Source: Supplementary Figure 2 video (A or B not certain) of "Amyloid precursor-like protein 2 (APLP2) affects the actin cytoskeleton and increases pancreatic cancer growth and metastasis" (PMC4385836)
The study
The authors ask what amyloid precursor-like protein 2 (APLP2) does in pancreatic cancer cells. They use S2-013, a human pancreatic cancer line (subclone of SUIT-2), carrying an APLP2 shRNA that is switched on by doxycycline (Dox, 1 µg/ml), and test invasion, migration, actin and tumour growth in mice.

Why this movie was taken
It is one of the live-cell scratch assays comparing cells cultured without Dox (shRNA off) and with Dox (shRNA on). Which condition this file shows is not labelled and is unsure. A confluent culture in a 6-well plate was scratched with a 200-µl pipet tip and kept at 37 °C in 5% CO2 on an inverted microscope. Single greyscale transmitted-light view, with no fluorescent marker shown; the cell-free scratch runs vertically between two cell sheets. The methods state images every 30 min for 24 h; the printed clock (h:min:s) runs from 00:00:00 to 17:59:59. Scale bar 10 µm, lower left.

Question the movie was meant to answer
How do the cells bordering the scratch behave over time, and how fast, if at all, does the cell-free area change?

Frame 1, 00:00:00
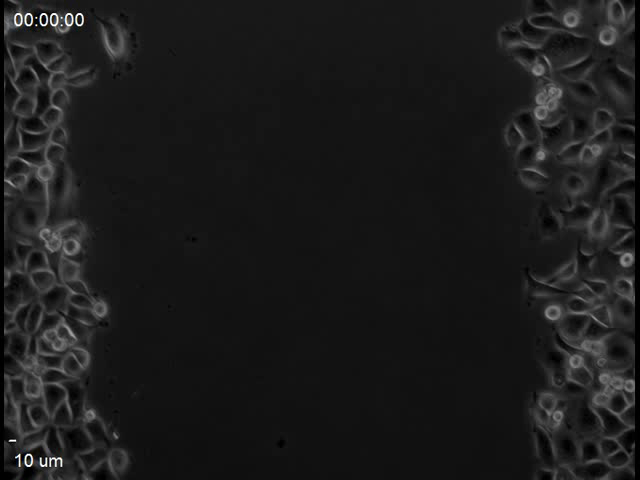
These pancreatic cancer cells (S2-013) grow as an epithelial sheet, and the scratch has just given two of its margins a free edge. Cells inside such a sheet are hemmed in by neighbours. In other epithelia, losing contact on one side lets border cells activate Rac and Arp2/3, push out actin-rich lamellipodia, grip the plastic through integrins and pull on followers through cadherin junctions. Division adds cells but usually contributes less over the first hours. APLP2 is a transmembrane relative of the amyloid precursor protein, and the study asks whether losing it alters actin and migration. Because the Dox condition here is unknown, the movie can show how these cells behave but not by itself assign the cause.

At time zero the sheets are still packed, with polygonal cells pressed border to border, more tightly on the left than on the right, where gaps remain. Most edge cells are compact and lack broad lamellipodia, so coordinated advance has not visibly begun. One elongated cell sits detached ahead of the left margin, and a few right-edge cells extend thin processes. Bright, round cells are loosely attached, through mitosis, injury or death; one frame cannot distinguish these. By the scale bar, the bare gap is roughly 600 µm, many cell widths to cross.

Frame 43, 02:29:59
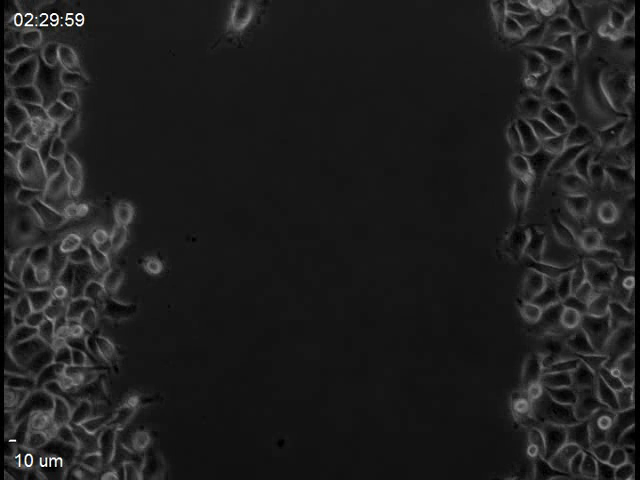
The sheets have begun to advance, slowly and unevenly, while a few cells leave and migrate alone. The lower left margin has moved about 30-50 µm in 2.5 h, with border cells stretching into the gap in place of the compact starting edge. The upper left has barely moved. The right sheet mostly fills its bays and internal gaps, so its cells look more continuous; the scratch has narrowed by perhaps 5-10%.

The detached cell travelled roughly 180 µm at a steady pace, trailing a thin tail, several times faster than the sheet. Free of neighbours, it probably turns protrusion and adhesion into movement without cell-cell drag. One bright, round left-edge cell proved viable: it elongated, broke away within 50 min, then crawled outward, changing shape, before rounding again, through retraction or mitosis entry. Round cells come and go within the sheets, but I cannot confirm divisions. Early closure therefore looks mainly migratory, with growth or pressure from behind possibly contributing.

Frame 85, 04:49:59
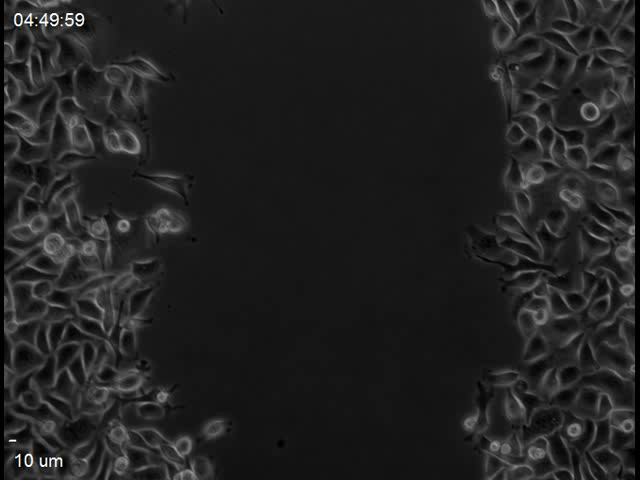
The sheets are now advancing faster, led by fingers rather than an even front. The upper left margin, which had hardly moved, gains roughly 80-100 µm, mostly after 03:40, as border cells spread and elongate toward the gap and leave a deep bay behind one detached spindle cell. On the right, flat cells with ragged leading processes extend a tongue about 50 µm, and another group protrudes near the lower edge, while the upper margin stays nearly still. The gap now averages about 480 µm. Leaders probably concentrate Rac-driven protrusion and traction, pulling neighbours whose junctions hold.

Rounding is often reversible: the round cell ahead of the left sheet appears to respread and regain contact with it by 02:50, and two round scouts ahead of the upper left margin elongate from about 03:50-04:00 and meet the advancing edge by 04:30. One large cell at the upper left edge instead is round by 03:40 and still round, at about the same size, at 04:50. A smaller neighbour lies against it from 04:10, so the pair they form looks like contact rather than division. Growth may contribute, but so rapid an advance still looks mainly migratory.

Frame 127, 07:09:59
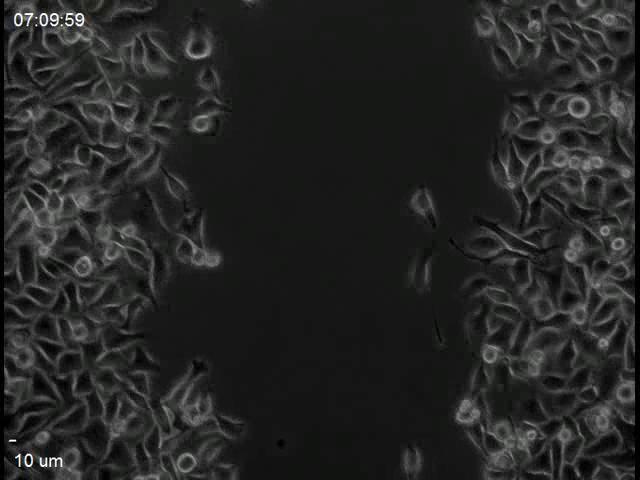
The cells now close the gap in two ways: the sheets fill their bays while border cells scatter ahead. The deep upper left bay fills with cells joined to the sheet, an advance of over 100 µm, mostly by 06:40, whereas the middle left margin hardly moves. The middle right margin gains roughly 55-70 µm. Continuous edges are now mostly 310-450 µm apart.

The right tongue sheds a leading cell by 06:40. A spindle cell leaves the lower right group and by 07:10 has crawled over 100 µm, largely along the scratch, drawing out a long tail. Its traction has probably outpaced the release of its rear adhesions. Left-side singles shift between spindle, many-pronged and round shapes; two advance about 60-80 µm, mostly in the first 1-2 h, then stall or turn along the margin, so losing neighbours frees cells without always sustaining direction, perhaps because weak junctions supply little guidance. The large round cell from the upper left border leaves it by about 05:40 and is displaced some 170 µm, partly outward and partly along the scratch, without spreading or dividing; weakly attached crawling or drift could move it.

One large cell inside the right sheet stays round throughout these 2.3 h, long for ordinary mitosis; arrest, poor attachment or death is possible.

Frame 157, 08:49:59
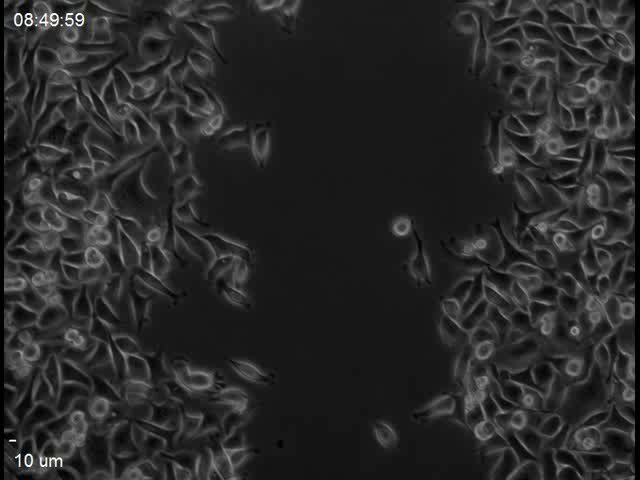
The sheets keep closing the gap, now largely by recapturing cells that had gone ahead and filling the space behind them. At the upper left, scouts regain contact with the sheet and the edge gains roughly 60-70 µm. Below, a chain of cells bridges the mouth of a bay while a very broad, flat cell probably spreads across its floor, with a fan-like edge by 08:30. The middle left group gains about 50 µm, mainly after 08:10, and the middle right about 30 µm, leaving roughly 270-450 µm between edges. A bay lower on the left barely moves, suggesting that local leaders matter more than uniform pressure.

One round left-side scout moves outward, then becomes a spindle by 08:50. A right-side single rounds around 08:10 and stays round. In the right tongue, a cell round from 07:40 to 08:10 is replaced by a small bright pair, probably a division. The long-rounded cell inside the right sheet turns lobed at 07:50, after about 3 h round, and two or three small round bodies occupy its place from 08:10 to 08:40. A delayed, perhaps multipolar division or fragmentation in death would both fit, and crowding neighbours keep this uncertain.

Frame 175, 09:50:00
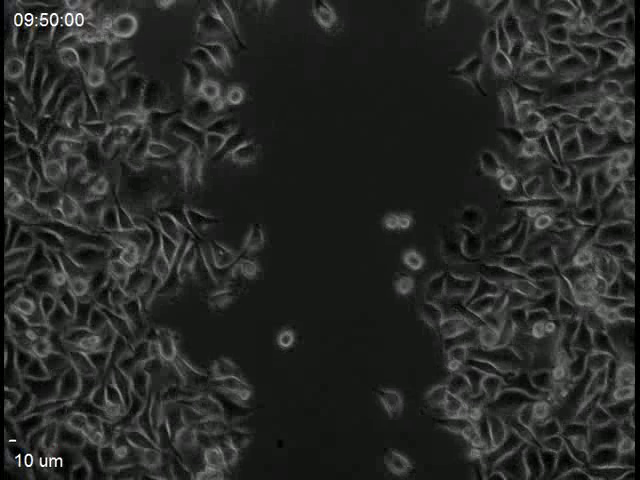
Cell division is now adding cells inside the gap, while the sheets advance only modestly and partly come apart behind their leaders. The right-side single that rounded around 08:10 elongates by 09:10 and is a clear round pair by 09:30, so its rounding was mitotic. The daughters have not respread by 09:50.

At the upper left, border cells move outward faster than followers replace them, opening a hole in the sheet from about 09:20; traction has probably exceeded what the junctions or crowding behind could sustain. The chain across the bay below also parts after 09:40. The middle right margin gains roughly 20 µm with a flat, fan-edged cell in its tongue, and the lower left front barely moves. The narrowest gap between the sheets is about 230-250 µm.

At the lower right, a spindle cell breaks free by 09:10 and crawls nearly 100 µm, while a neighbouring single rounds, then respreads. The lower left scout drifts about 60-70 µm outward as it rounds; mitotic entry is possible, but no division is visible.

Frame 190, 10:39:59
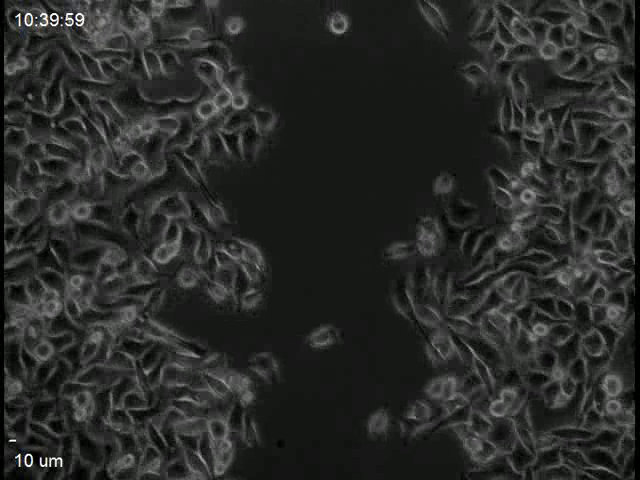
The right tongue now leads closure, gaining about 40 µm, while the left sheet mainly repairs holes behind its leaders. Two singles ahead of the tongue draw together by 10:00 and respread near its edge; the tongue's border cells then lengthen into a roughly parallel array along the front. Contact between moving neighbours probably aligns their actin and traction. The narrowest gap is now about 180-190 µm.

At the upper left, cells spread into the hole, shrinking it to a small enclosed pocket, so strain had outpaced followers only temporarily. The bay below the middle left finger stays open.

The daughters seen at 09:50 are apart by 10:00 and over 100 µm apart by 10:40: one becomes a spindle near the tongue, the other crawls along the right margin. Division thus supplied migrants, perhaps dispersed by contact repulsion. The rounded lower left scout instead elongates by 10:10 and moves about 50 µm without dividing, so its rounding was probably part of its crawling rather than mitosis.

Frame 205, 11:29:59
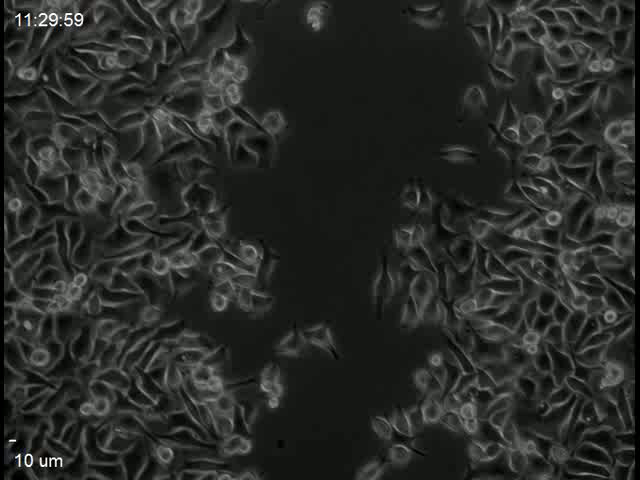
The sheets mostly hold their fronts now, while single cells loosen from the leading edges and keep narrowing the gap. On the right, the parallel array at the tongue opens up, and one spindle cell steps about 20-30 µm ahead by 11:20, so the alignment was temporary. The narrowest distance between cells is about 150 µm, but the continuous margins gained less. The middle left finger barely advances and several of its cells round up.

An edge cell from the lower left stretches by 10:50, detaches and crawls about 50 µm to meet the nearly stationary scout, forming a two-cell bridgehead. Chance or local guidance could explain this. At the lower right, border cells scatter into a loose group with gaps behind.

Behind the upper left front, cells close the remaining pocket, so followers still catch up, although a cluster of border cells there stays round. The daughter cell that had crawled along the right margin is round from 10:50 to 11:10, then elongates as a single cell. Only about 1.5 h after its birth, this is much more likely retraction than another mitosis. The long-rounded cell at the top becomes lobed by 11:30; blebbing, death or late division are all possible.

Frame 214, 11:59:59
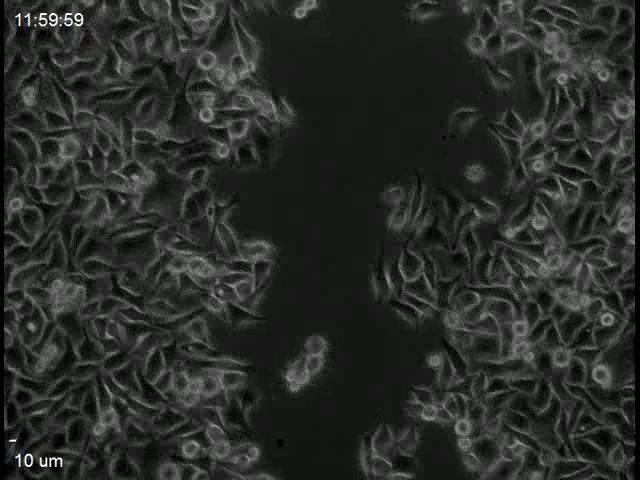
The loosened cells are now re-aggregating, and the left sheet is closing a bay that had lagged for hours. From 11:40, cells beside the middle left finger elongate across the bay below it, and by 12:00 they cover much of its floor. Border cells just below stretch about 30 µm outward. Several rounded finger cells give way to spread ones, but the tip barely advances, so this gain is mostly infilling by migration and spreading.

The two-cell bridgehead and a clump from the lower left draw together and become a compact, rounded island by 12:00. The scattered lower right cells also gather into a cluster, still separated from the margin. Cadherin contacts and cortical tension may be outcompeting spreading on plastic. In the tongue, followers close up behind the leading spindle; the narrowest gap is about 140 µm.

The daughter cell on the right, a spindle again since 11:30, rounds once more between 11:50 and 12:00; less than 3 h after it was born, retraction is more likely than mitotic entry. The lobed cell at the top becomes two small bright bodies, through division or fragmentation in death.

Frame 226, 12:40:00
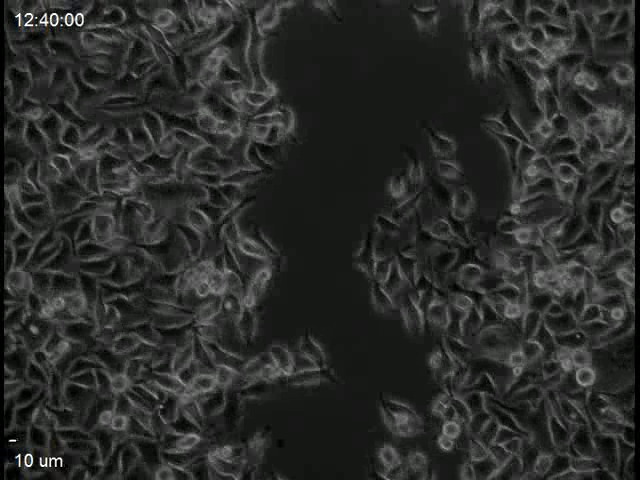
The left sheet gains most of its ground by recapturing its bridgehead. The compact island respreads by 12:10, so its rounding was brief and not tension permanently beating adhesion. Cells of the lower left margin stretch toward it, meet it by about 12:30, and form a finger by 12:40. The continuous edge thus jumps over 100 µm while the tip barely advances. Renewed contact probably lets junctions form and followers crawl along it; the margin just below draws back slightly, perhaps because its cells fed the finger.

Cells also fill the bay above the middle left finger and shrink the pocket behind it until it is hardly visible. On the right, the spindle that rounded by 12:00 appears to respread beside the tongue by 12:10, favouring retraction over mitosis, and another single joins its upper end. The tongue gains about 20 µm, leaving roughly 120 µm between middle fronts. The lower right cluster loosens again, so aggregation there was reversible.

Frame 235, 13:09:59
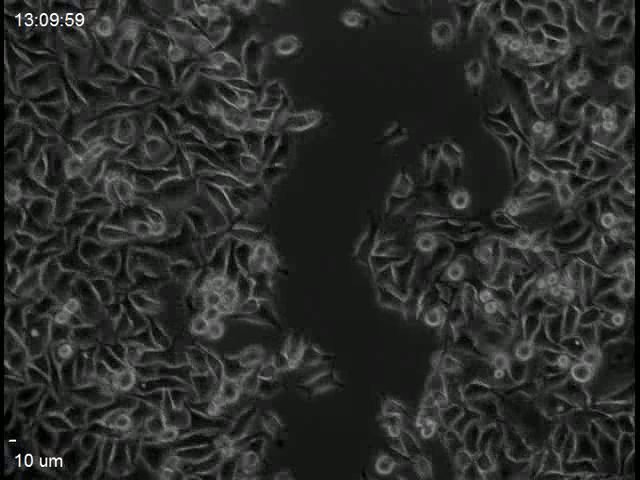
The cells now gain ground mainly by filling recesses, while rounding loosens parts of both fronts. Beside the bridgehead finger, cells of the lower left margin spread about 50 µm across the bay below it, so the earlier retreat there was temporary. The upper left margin sends out a spread cell about 40 µm. The finger tip gains only some 10 µm, but it now faces lower right singles across about 60 µm of bare plastic.

Behind the middle left finger, a dense clump resolves into a growing group of round cells, and the bay beneath it reopens by about 50 µm. Retraction there has probably outpaced respreading; mitosis, crowding or death could contribute.

The right tongue's tip holds, leaving about 100 µm across the middle, while several of its cells are round. One spindle at its upper end rounds by 13:00; no daughters are visible. At the upper left, a round cell separates by 12:50 and moves some 30 µm into the gap, through crawling or passive drift.

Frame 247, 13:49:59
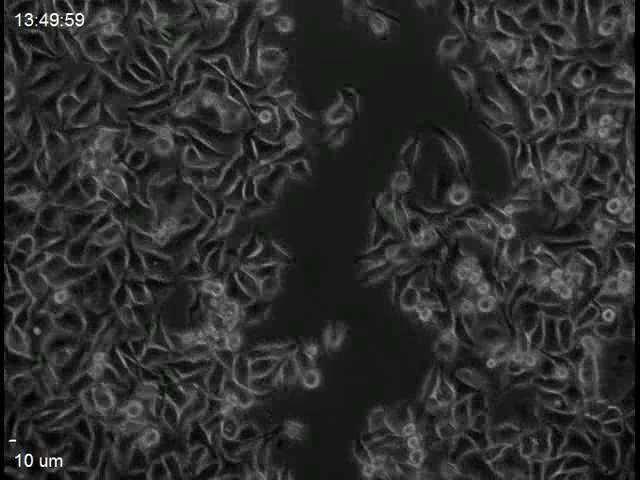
The fronts nearly stall across the middle, where the gap stays about 100 µm, while cells at their leading points detach or round up and infilling continues behind them. At the upper left, the spread leader stretches outward and breaks from the margin by about 13:30. A small single in the gap crawls roughly 80 µm toward it, and the two are close together by 13:40, perhaps seeding another bridgehead. The lower left finger loosens: its spread tip cells round by 13:30 and one separates by 13:50, though flat cells fill in behind. Adhesion at the tip is probably weaker than contraction for now.

The round clump behind the middle left finger loses its smooth outlines and, from 13:30, extends down to the sheet below, closing the bay's inner end but enclosing a bare pocket. Respreading is likely; blebbing or death in some cells is possible.

The lower right singles form a flatter cluster that advances about 30 µm. At the upper end of the tongue, the cell round since 13:00 shows no daughters, while its neighbours elongate into an arch around bare plastic.

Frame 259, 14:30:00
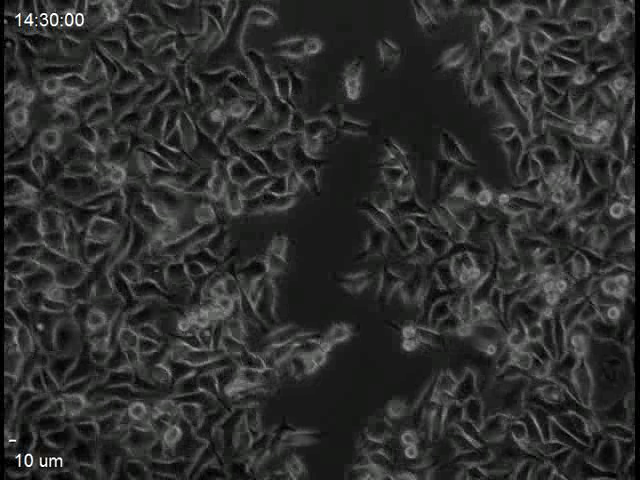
The cells bring the two sheets close at the upper gap by recapturing a scout, while division adds cells in the remaining space. The small single there becomes many-pronged by 14:10 and joins the upper left margin. Its outstretched neighbour now faces the right tongue across about 30-40 µm. The detached leader beside it rounds by 14:00 and is a bright pair by 14:10, so its retraction probably ended in division; the pair stays together. The cell round since 13:00 in the right arch also looks two-lobed by 14:10, favouring mitosis, though its daughters are hard to follow as the arch breaks up.

The lower left finger reattaches its separated cell and respreads, gaining 20-30 µm, so its loosening was temporary. It now faces a right-side cell process about 50 µm away. Cells fill the bare pocket behind the middle left finger while the adjacent clump stays rounded, so migration and spreading by neighbours, not clump respreading, probably closed it. Across the middle, the right tongue's foremost cell reaches out and narrows the gap to about 70-90 µm.

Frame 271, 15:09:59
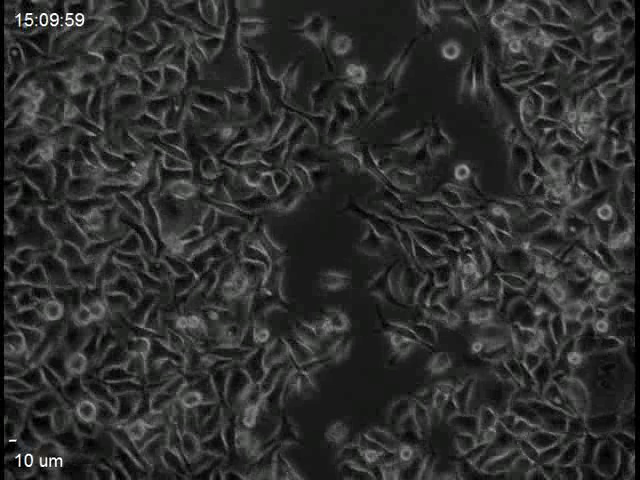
The two sheets now make their first apparent contact, at the upper gap. A spindle from the right tongue lies beside the left tip from 14:50, separated by a narrow strip, and by 15:10 spread cells join the fronts into a bridge. The remaining bare area is therefore divided into upper and lower parts. Behind the bridge the tongue's cells lengthen into a parallel array, perhaps aligned by traction between neighbours. The tongue's foremost cell below, however, comes away by 15:10 and lies alone, so the middle margins stand about 100 µm apart again. The divided leader pair moves back to the upper left margin and partly spreads by 14:50, but a bright round pair, probably the same cells, stands off it again by 15:00.

Infilling also continues: left cells fill the inlet above the middle finger, gaining about 50 µm, and much of its round clump disperses or flattens. The lower finger's tip pushes a process about 25 µm forward by 14:50, then withdraws and rounds, leaving that gap near 50 µm. A lower left spindle detaches, crosses some 40 µm and rounds beside the right cluster.

Deep in the left sheet, a round cell becomes a clear pair by 14:50, so division also adds cells behind the front.

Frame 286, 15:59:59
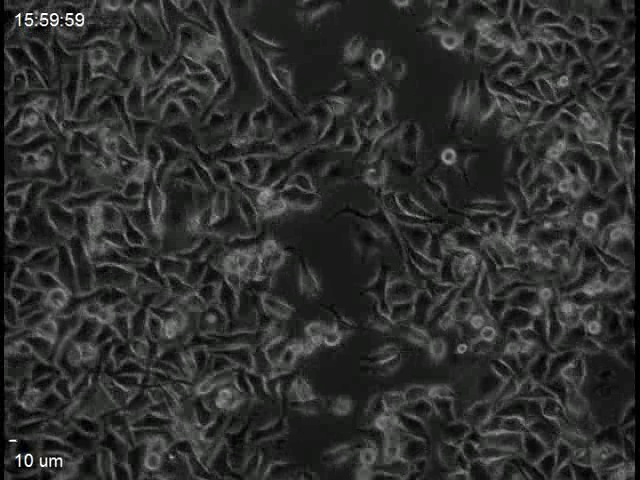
The two sheets are consolidating their first contact: cells from both sides widen the upper bridge into a continuous multicellular band, showing that the contact lasts at least 50 min. Cells along its right shoulder fill much of the former arch. At the upper left, border cells become long and parallel along the concave margin, probably under tension transmitted through the bridge; its parallel cells in the right tongue, by contrast, loosen and leave bare spots.

A second junction is close. Right-side cells extend a thin process toward the lower left finger, leaving perhaps 10-20 µm and nearly enclosing the middle bare area. The finger's tip stays rounded, so the right side supplies most of this reach. That area narrows little: its lone cell rounds by 15:30, then elongates by 15:50 about 35 µm nearer the left sheet, without dividing.

Round cells again cluster behind the middle left front from 15:40, so the clump's earlier dispersal was temporary; crowding, detachment or death remain possible. Lower right cells advance roughly 30 µm.

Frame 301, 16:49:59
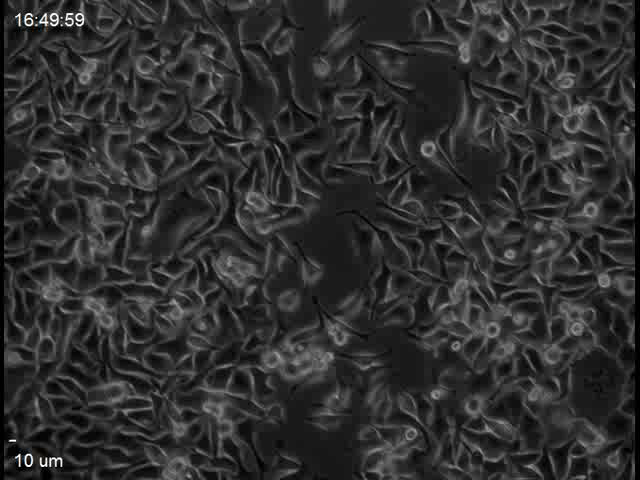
The two sheets make a second link across the scratch, near its top. Several singles there stay round until about 16:30, then respread by 16:40. By 16:50 long, thin cells span from the widened upper bridge to the right margin, nearly enclosing a lens-shaped bare pocket. Respreading so soon after rounding suggests reversible loss of adhesion rather than death. Cells also spread into the concave upper left margin, continuing the infilling.

At the lower left finger, the thin right-side process now appears to touch a small bright pair left near the finger's tip by 16:20, almost sealing the middle bare area. This contact is fragile: behind the pair, finger cells round into a growing clump, so contraction, loss of adhesion or death may be offsetting the reach. The middle area stays about 90 µm wide, whereas lower right cells fill part of the recess above them. Closure now probably depends on bridging and infilling more than on a uniform front.

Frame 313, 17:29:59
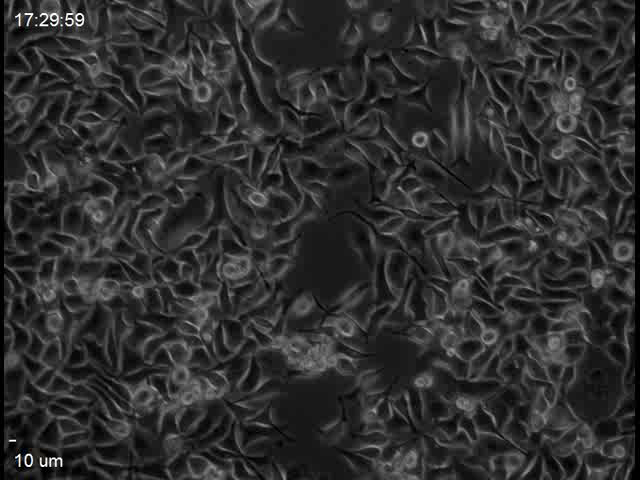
The left sheet gains ground in the middle mainly by taking back a stray cell. The lone cell there becomes a pair of rounded bodies beside an elongated cell by 17:10, and they press against the left margin by 17:20. By 17:30 spread cells form a smoother edge in their place. Division is possible but unresolved. Cells also spread down from the upper bridge, so the middle bare area becomes shorter while its width stays roughly 90-100 µm.

Near the top, left cells fill the inlet above the bridge. A many-pronged cell enters the lens-shaped pocket from about 17:10, while the single beside it stays round.

The clump at the lower left finger persists, but by 17:30 it appears to touch right-side cells, strengthening the lower link. The thin dark process credited with that contact has scarcely moved, so it may be a retraction fibre or a mark on the plastic, making that claim less certain. Below, cells narrow the gap only modestly.

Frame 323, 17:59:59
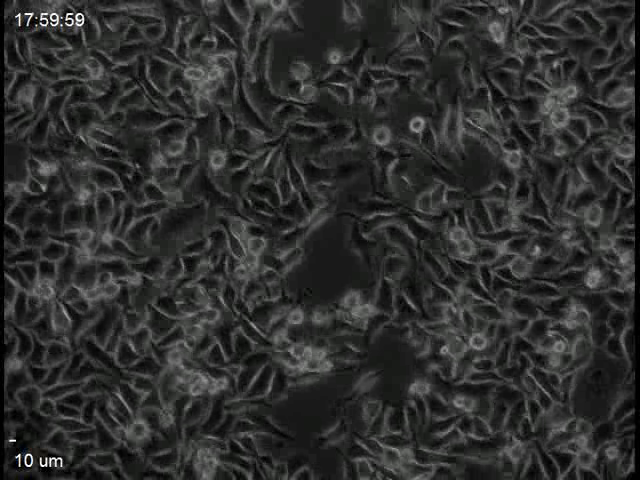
The two sheets end the movie joined but not fully closed, with spreading and rounding nearly balanced at the links. Upper bridge cells spread along the left side of the middle bare area, narrowing its top into a triangle, but its base stays about 100 µm wide. Behind the bridge, a rounded left-sheet cell respreads by 17:40 and its neighbours lengthen into a fan converging on the bridge, probably along lines of tension.

Along the lower link, spread cells give way to a row of round ones by 18:00, while flat cells beside the shrinking clump extend toward the right side. The thin dark process there has vanished, making a mark on the plastic unlikely. Near the top, a second cell rounds by 17:40, and the slender link to the right margin seems to loosen.

Over 18 h, a gap of about 600 µm became separate bare patches covering roughly 5-7% of its starting area. Inward movement of the sheets, recapture of scouts and bridging are all visible; division also added cells, in a share the movie does not give. Without the Dox label, this pace cannot be assigned to APLP2 status.

